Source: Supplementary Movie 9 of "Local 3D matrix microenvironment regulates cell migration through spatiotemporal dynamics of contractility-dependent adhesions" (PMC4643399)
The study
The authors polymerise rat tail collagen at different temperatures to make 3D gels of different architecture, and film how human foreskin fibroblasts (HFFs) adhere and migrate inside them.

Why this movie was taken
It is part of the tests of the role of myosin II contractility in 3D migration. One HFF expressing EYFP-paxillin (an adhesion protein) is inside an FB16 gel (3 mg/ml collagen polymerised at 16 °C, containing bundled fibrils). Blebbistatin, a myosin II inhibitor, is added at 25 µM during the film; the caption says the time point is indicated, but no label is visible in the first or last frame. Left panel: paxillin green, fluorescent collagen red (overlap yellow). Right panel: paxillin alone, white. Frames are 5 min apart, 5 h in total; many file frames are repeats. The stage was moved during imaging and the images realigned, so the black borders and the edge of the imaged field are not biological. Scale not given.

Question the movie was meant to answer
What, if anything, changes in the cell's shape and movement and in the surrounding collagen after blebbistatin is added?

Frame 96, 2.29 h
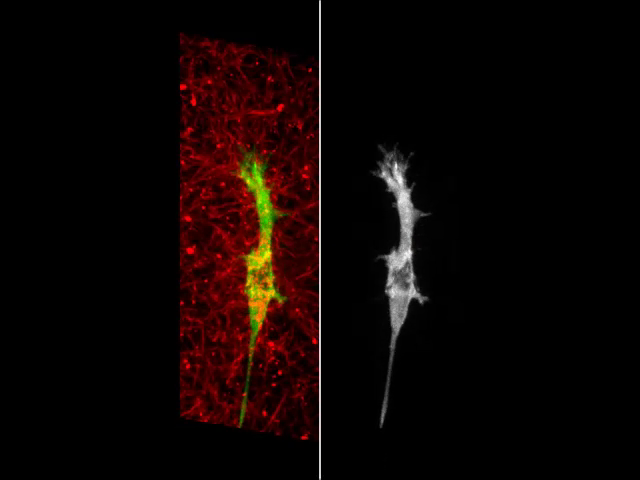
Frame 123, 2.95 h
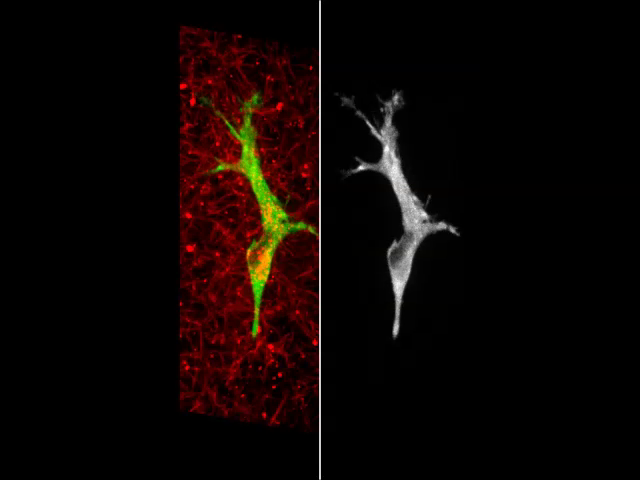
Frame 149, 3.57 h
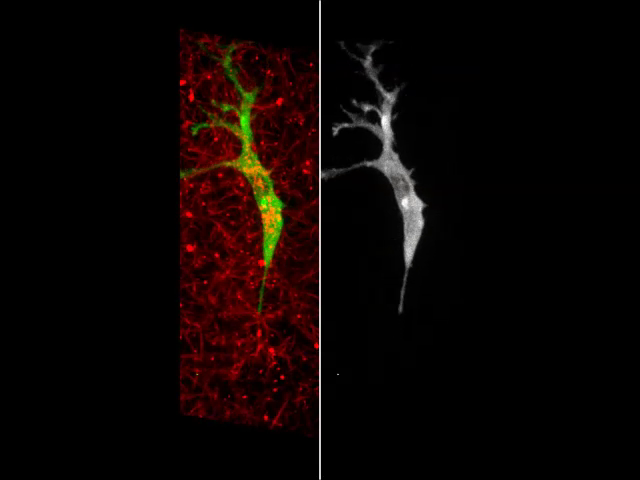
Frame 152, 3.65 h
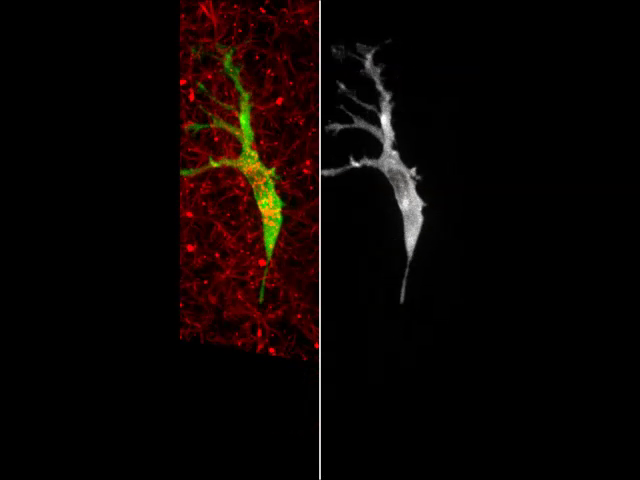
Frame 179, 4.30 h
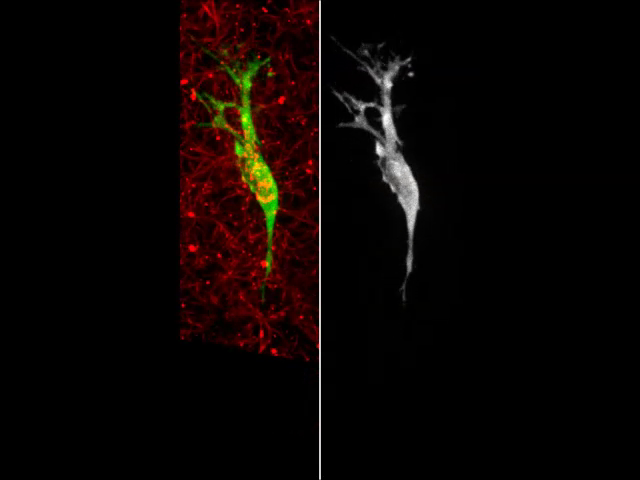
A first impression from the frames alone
The nucleus makes a rapid catch-up move after gel traction has fallen. Seen: after lying off-centre behind a notch (frames 113-125), the paxillin-poor oval passes the bend within about two imaging intervals and keeps advancing to frame 148, while nearby collagen landmarks hardly move. A rough reading of the contact sheets makes the first step faster than its average pre-drug advance. Known: myosin II is often needed to move nuclei through tight 3D pores. Inference: the stall may be a geometric trap, and release may come from stored nuclear or membrane elasticity, removal of rear load after tail release, microtubule motors or residual myosin. Loss of external traction and nuclear speed appear uncoupled here, which the notes do not stress.

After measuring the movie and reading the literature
Cell nucleus stalls, then catches up
In one fibroblast treated with a myosin blocker, the nucleus stalled for about half an hour at a bend and then moved forward at about twice its pre-drug speed after the cell had stopped drawing in the collagen ahead of it, but two equally fast nuclear moves had already happened while it was still pulling.

A fibroblast crawling through collagen has to bring its nucleus along, and myosin II is widely thought to help. The first reader saw the nucleus hang back behind a bend and catch up after blebbistatin had lowered the pull on the gel. This rests on one cell, with no nuclear marker, no vehicle film at this interval and no test of force inside the cell, so the cause is untested.

The stall and the catch-up are real. Among 61 distinct images, with collagen held in register, the paxillin-poor oval advances 3.3 px per step before the drug, 1.3 from f104 to f125, and 7.4 from f125 to f148. Automatic outlines alone give 6.4 to 6.7. Cell mass moves steadily meanwhile, so the nucleus shifts within the cell, sliding past a fixed paxillin spot. It is not a two-interval jump: the start is gradual and the move lasts about eight steps.

Nor is it special to lost traction. Of three fast episodes, two came earlier: f33-77, beginning in the last pre-drug step with an hourglass nucleus, and f101-104, when collagen ahead was still being drawn in. Only the third, 1 of 3, came after that inward movement stopped: it is present in 12 of 12 steps from f3 and near zero in 10 of 10 steps from f119 to f148. Matrix also parts around the nucleus during the move, but it did so before the drug, and this parting does not track nuclear steps.

I favour stop-and-go passage at a bend. The nucleus elongates in the stall and widens as it sets off, as recoil would predict, though its top speed comes later. The tail let go first, yet the nucleus waited three to four more steps. Residual myosin is a serious rival: the paper's own traction plot shows about a third of normal force left at this dose, by eye.

Fig. 7d shows this same cell with its body marked and advancing, under text that says cell body movement slowed. Fig. 6 and Supplementary Figs 6 and 7 hold no nuclear data. Movie 10 shows a larger release with an integrin antibody, which its caption reports. Nuclear stall, deformation and acceleration in collagen are published (PMC6627020), as is continued migration of contractility-inhibited cells through collagen tracks (PMC9110550). What is left is one more instance, in one blebbistatin-treated fibroblast.

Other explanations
1. Residual or internal myosin contractility (about 25%). For: perinuclear contraction need not move the gel; matrix was still drawn in at f95-104, so the drug effect looks late here; Supp. Fig. 6a shows median traction at 25 uM of about a third of control by eye, not zero, although the text says near-complete loss. Against: no convergent matrix pulse in f119-148; a red filter was used to limit blue light with blebbistatin.

2. Removal of rear load by tail release (about 15%). For: tail end 423 to 343 px over f107-122, and matrix behind springs back +2.0 to +2.3 px per 3 steps. Against: nucleus stays still 3-4 steps (15-20 min) after the main tail jump (f113-116); body-rear speed only 3.1 to 3.75 px/step.

3. The side arm widens or pulls the bend open (possible contributor to the best explanation). Cell width 25 px ahead of the nucleus is 49 px at f122-125 and 21 px by f136. Timing fits; cause not tested.

4. Microtubule motors (about 7%). Not testable here.

5. Artefact: realignment, repeats, or the oval not being the nucleus (about 3%). No stage move within f77-f149; oval continuous f3-136; uncertain by several px after f139.

6. Carried by recoiling gel: matrix ahead moves about 0.6 px/step against 7.4, so at most about a tenth.

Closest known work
PMC6627020 (opened), nearest: HT1080 nuclei in collagen and microdevices slow, deform, then accelerate up to sixfold with rounding. Same: stall, deformation, acceleration with shape recovery. Differs: fibrosarcoma, no blebbistatin result in the passages read.
PMC9110550 (opened): HT1080 in collagen tracks with Y-27632 or blebbistatin; migration persists at 45-65% of normal speed, nuclear shape change increases in narrow tracks, wall deformation lost. Same: nuclei still advance without gel deformation. Differs: cancer cells, channels, no stall-and-catch-up event reported in the passages read.
PMC4643399 (source, opened): Movie 10 release with mAb13.
PMC11338266 (opened): pulling and pushing forces on nuclei in channels.
PMC5216963, PMC10625109 (listings only): myosin IIB nuclear translocation; dynein-powered locomotion.
Left as new: one fibroblast nucleus doing this under blebbistatin in random bundled collagen after inward matrix movement stopped.

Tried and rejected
Automatic left/right panel alignment failed, so collagen masks used the left panel's own green channel. The first near/far collagen split mixed regions and was replaced. My earlier argument that matrix parting around the nucleus shows relaxation was dropped: the same parting is present before the drug; loss of inward movement ahead of the cell tip is used instead. Correlation of matrix parting with nuclear steps found nothing in any of three periods. Automatic outline after f139 is cut by a bright paxillin spot; those centres are by eye. The spot stays near y 196-203, x 404 in f133-154 while the nucleus passes; its identity is unknown. The nucleus is lost after about f154. Pre-drug cell mass is not used as a baseline because the tail is cut by the frame. Searches covered open titles and abstracts only.

